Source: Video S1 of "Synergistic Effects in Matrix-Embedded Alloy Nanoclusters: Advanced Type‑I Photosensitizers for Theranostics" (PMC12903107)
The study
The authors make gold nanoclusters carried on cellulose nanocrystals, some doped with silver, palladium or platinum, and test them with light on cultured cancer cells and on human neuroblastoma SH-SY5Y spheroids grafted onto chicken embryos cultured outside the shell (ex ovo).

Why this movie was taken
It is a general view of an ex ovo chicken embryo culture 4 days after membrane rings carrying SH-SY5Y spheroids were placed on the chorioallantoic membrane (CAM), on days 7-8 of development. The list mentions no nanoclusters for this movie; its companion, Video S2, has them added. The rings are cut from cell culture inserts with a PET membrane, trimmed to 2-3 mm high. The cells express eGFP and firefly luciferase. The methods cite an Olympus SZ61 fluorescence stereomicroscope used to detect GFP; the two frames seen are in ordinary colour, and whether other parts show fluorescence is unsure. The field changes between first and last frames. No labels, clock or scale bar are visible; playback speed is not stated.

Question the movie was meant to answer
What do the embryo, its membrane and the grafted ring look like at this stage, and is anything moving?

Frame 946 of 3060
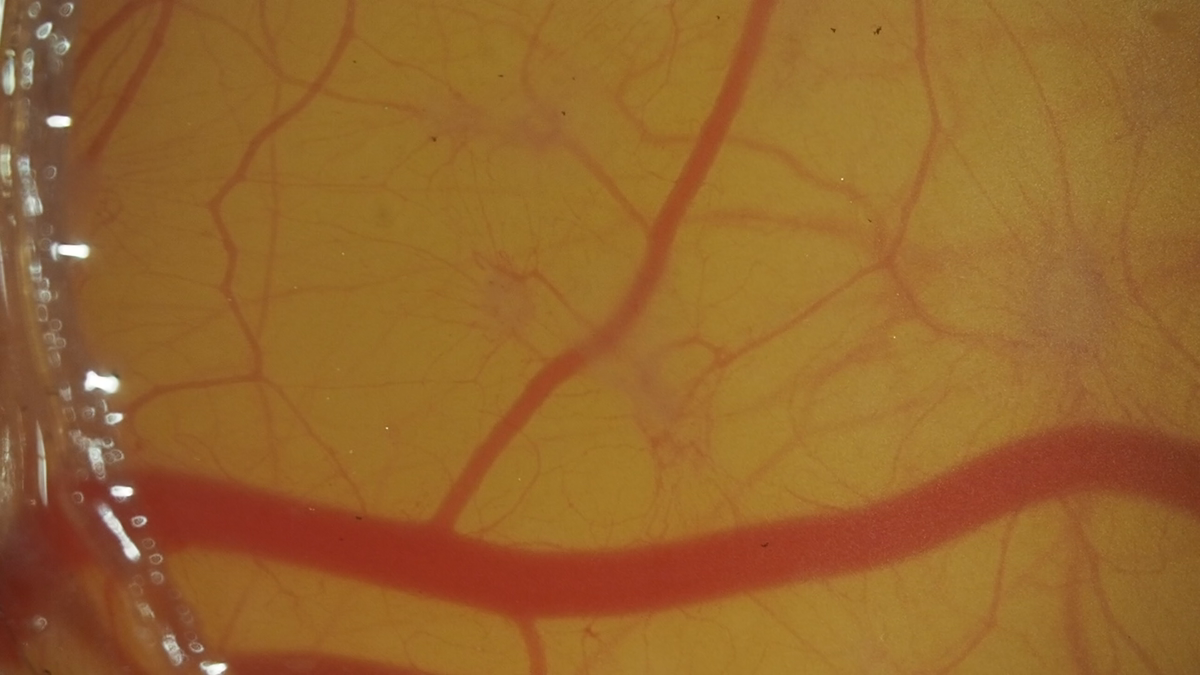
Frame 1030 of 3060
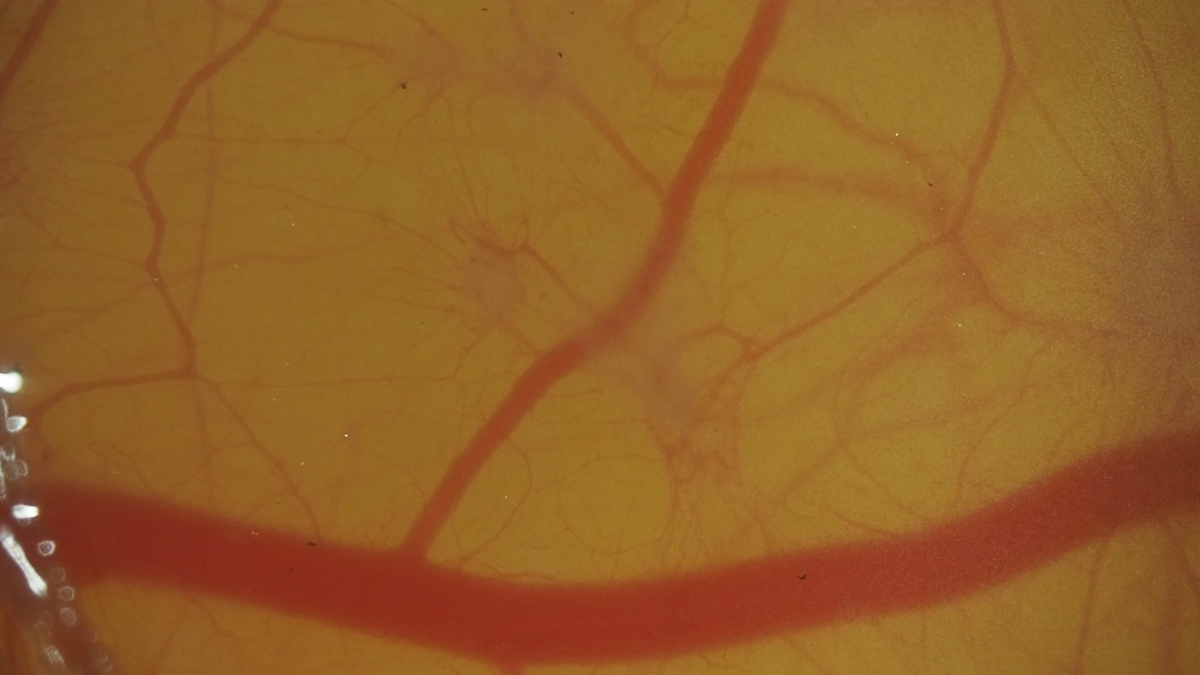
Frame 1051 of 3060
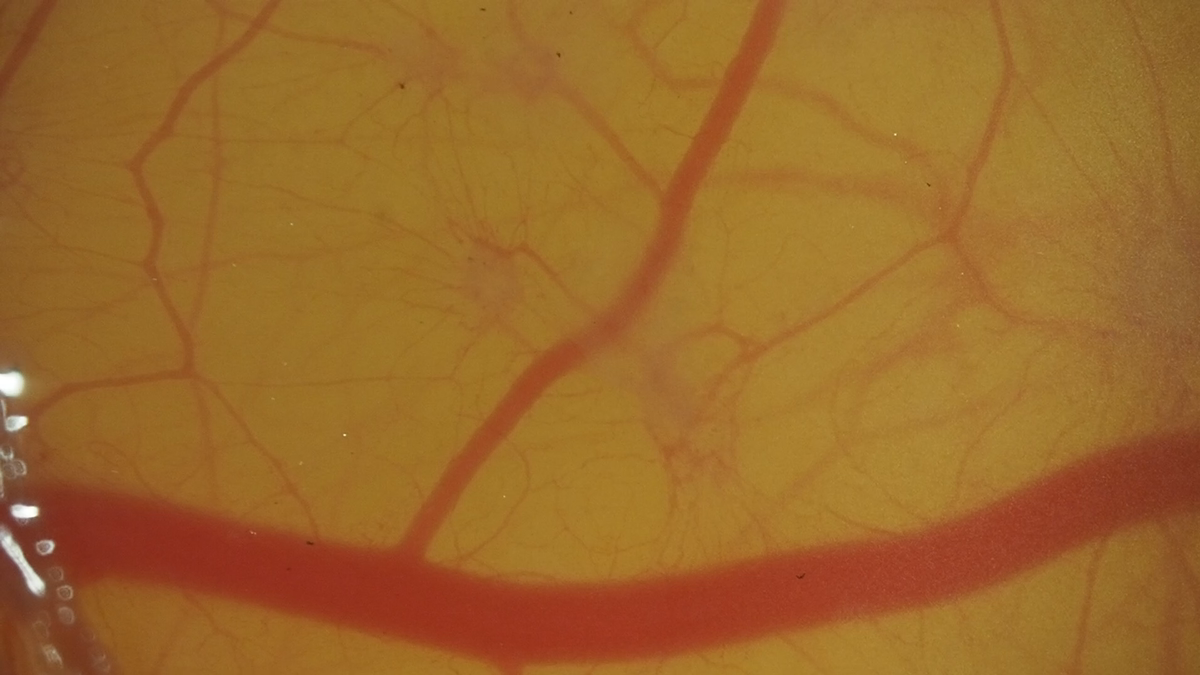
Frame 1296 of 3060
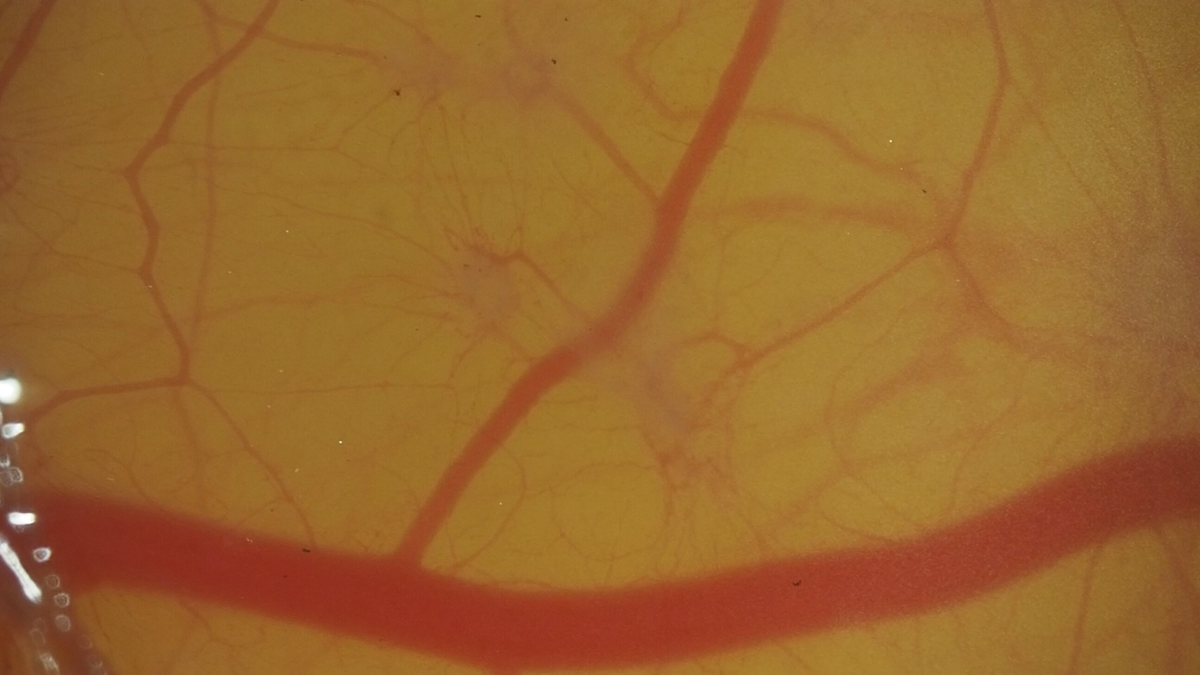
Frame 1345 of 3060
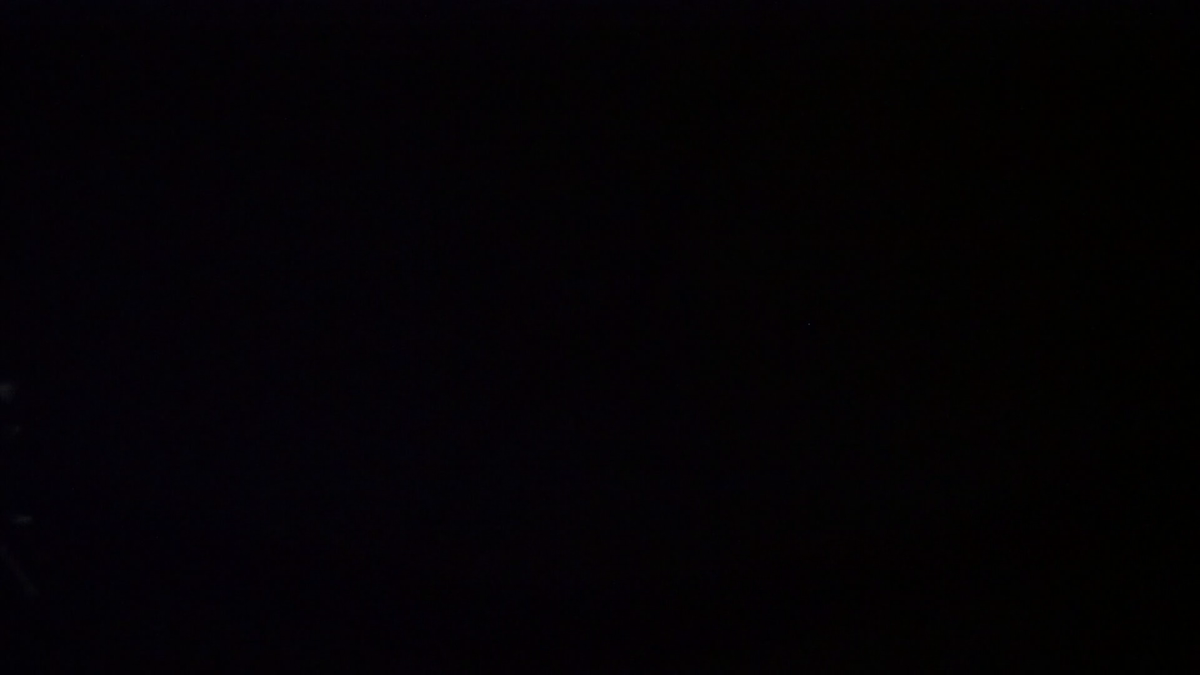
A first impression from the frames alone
Most vessel-convergence foci are not shown to glow, and the largest was never tested under good excitation. Seen: in white light at least five or six hazy patches draw in fine vessels. At frame 1436 only the rounded focus and the patch on the side-branch bend stand out, and the two tufts beside the bend do not. The largest spoke-like patch above the trunk lies at the dim edge of the excited field, and the patch sitting on the side branch farther along is out of view. Inference: convergent vessels are a poor stand-in for living eGFP-bearing cells here. The dark hubs could be wound responses, dead or non-expressing grafts, or ordinary CAM branching. Scoring response from vessels alone could therefore mislead.

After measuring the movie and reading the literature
One of four tested vessel hubs clearly glows
In one chick-embryo culture carrying human tumour cells, fine vessels gather at six or seven pale spots; of the four spots that could be judged for the cells' green glow only one clearly has it, one more is ambiguous, and two were not properly tested.

What cannot be tested comes first: there is no cell-free ring, section or earlier time point, so the cause of the hubs is open. The one internal control, haze outside the ring, was mixed: weaker than hubs A and D in frame 451, stronger than every hub in frame 565.

The movie scans a chick embryo, enters a graft ring in white light, then switches to green fluorescence. Fine vessels draw toward pale mauve patches. At high zoom the haze at the upper hub (A), left tuft (B) and big spoke hub (D) exceeds all 447 comparison sites; four weaker patches exceed the 97.5th percentile; a nearby node is only a branch point. C's haze vanishes at lower zoom. A score for the spokes failed on visible cases, so the convergence rests on inspection.

I carried hub positions into fluorescence by registering vessels. The background is yellow autofluorescence, so a hub had to be both brighter and greener. Of four hubs that could be judged, one passes: A (+8.5% green, -12% red/green). A2, B and C do not, though an added A-like signal there is recovered. C0 is ambiguous: bright in one block, but yellow. D was seen at half A's light, with edge controls too noisy to decide. E never enters the registered fluorescent frames.

A second oval body over the bend passes narrowly in both blocks, yet automatic segmentation missed it. It is not the pale bend patch, as the first reader had it: its centre lies about 90 px away, over the vessel, between B and C.

I favour, at 45%, two spheroids with host vessel convergences beside them. The control rings of Fig. 8 have two luminescent spots each. B and C may simply be the vascular rim of the bend graft. Ordinary CAM branching, dead or silent cells, and small masked clusters remain open. In Video S2 the one hub shown under excitation glows; its second hub is out of frame, so nothing is replicated.

The paper's legend says 'vascularized spheroids' and does not mention dark hubs; Fig. S13 concerns cultured cells. Response is scored by luciferase, so its conclusion is untouched. Vessels gathering without grafted cells is known: cell-free silk gives spoke-wheels (PMC8074929), plain collagen is vascularised (PMC7822194), and a neuroblastoma review warns of non-specific inflammation (PMC10572838). What is left is a modest caution from four judged hubs in one ring.

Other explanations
1. Ordinary CAM branching, layer crossings or yolk-sac background (20%): node F is such a point; outside haze in frame 565 exceeds the hubs. Against: A, B and D exceed all 447 sites at high zoom; spokes like theirs were not seen by eye outside the ring.
2. Dead, dispersed or non-expressing graft cells at the dark hubs (18%): luminescence falls in most control spheroids over 2 days; B's haze resembles A's. Against: more hubs than luminescent spots in the Fig. 8 rings, but the number of spheroids in this ring is not stated.
3. Living eGFP cells masked by depth, focus or autofluorescence (12%): signal contrast is only 5-11%; clusters well below A would be missed. Against: B and C lie in the best-lit zone.
4. Other or mixed causes (5%). Registration error alone is unlikely: the vessels are seen in both channels, and the 90-170 px offsets are far larger than the few-pixel shifts.

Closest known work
Nearest: PMC8074929 (opened at passages): cell-free silk scaffolds on E8 CAM produced spoke-wheel vessels, later than cell-seeded ones; filter paper did little. Same: vessel spokes without grafted cells. Differs: scaffold rather than non-glowing hubs inside one cell-bearing ring.
PMC7822194 (opened at passages): macrophage depletion lowers vessel ingrowth in plain and in cell-bearing collagen onplants ex ovo. Differs: plugs, no fluorescence map.
PMC10572838 (opened at passages): neuroblastoma CAM review; warns of non-specific inflammation, of confusing new with existing capillaries, and of angiogenesis from technical errors.
PMC11408908 (opened at passages): CAM vessels grow into kidney-bearing chips; no empty-chip CAM control in the passages read.
PMC4583126: not available.
Left as new: only the site-by-site comparison in one ring, 1 of 4 judged hubs eGFP-like.

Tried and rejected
Radial-orientation score: failed on the visible hubs (-0.13 to +0.12; grid 95% -0.16 to +0.15), so it says nothing and the spokes rest on eye. SIFT unavailable; intensity registration from hand landmarks used. Brightness alone rejected, since C0 and the crescent are bright but yellow. Same-column control for D: too noisy to decide. Haze outside the ring: mixed, does not support ring-specific hubs. Segmentation of low red/green: finds A only, in both blocks.

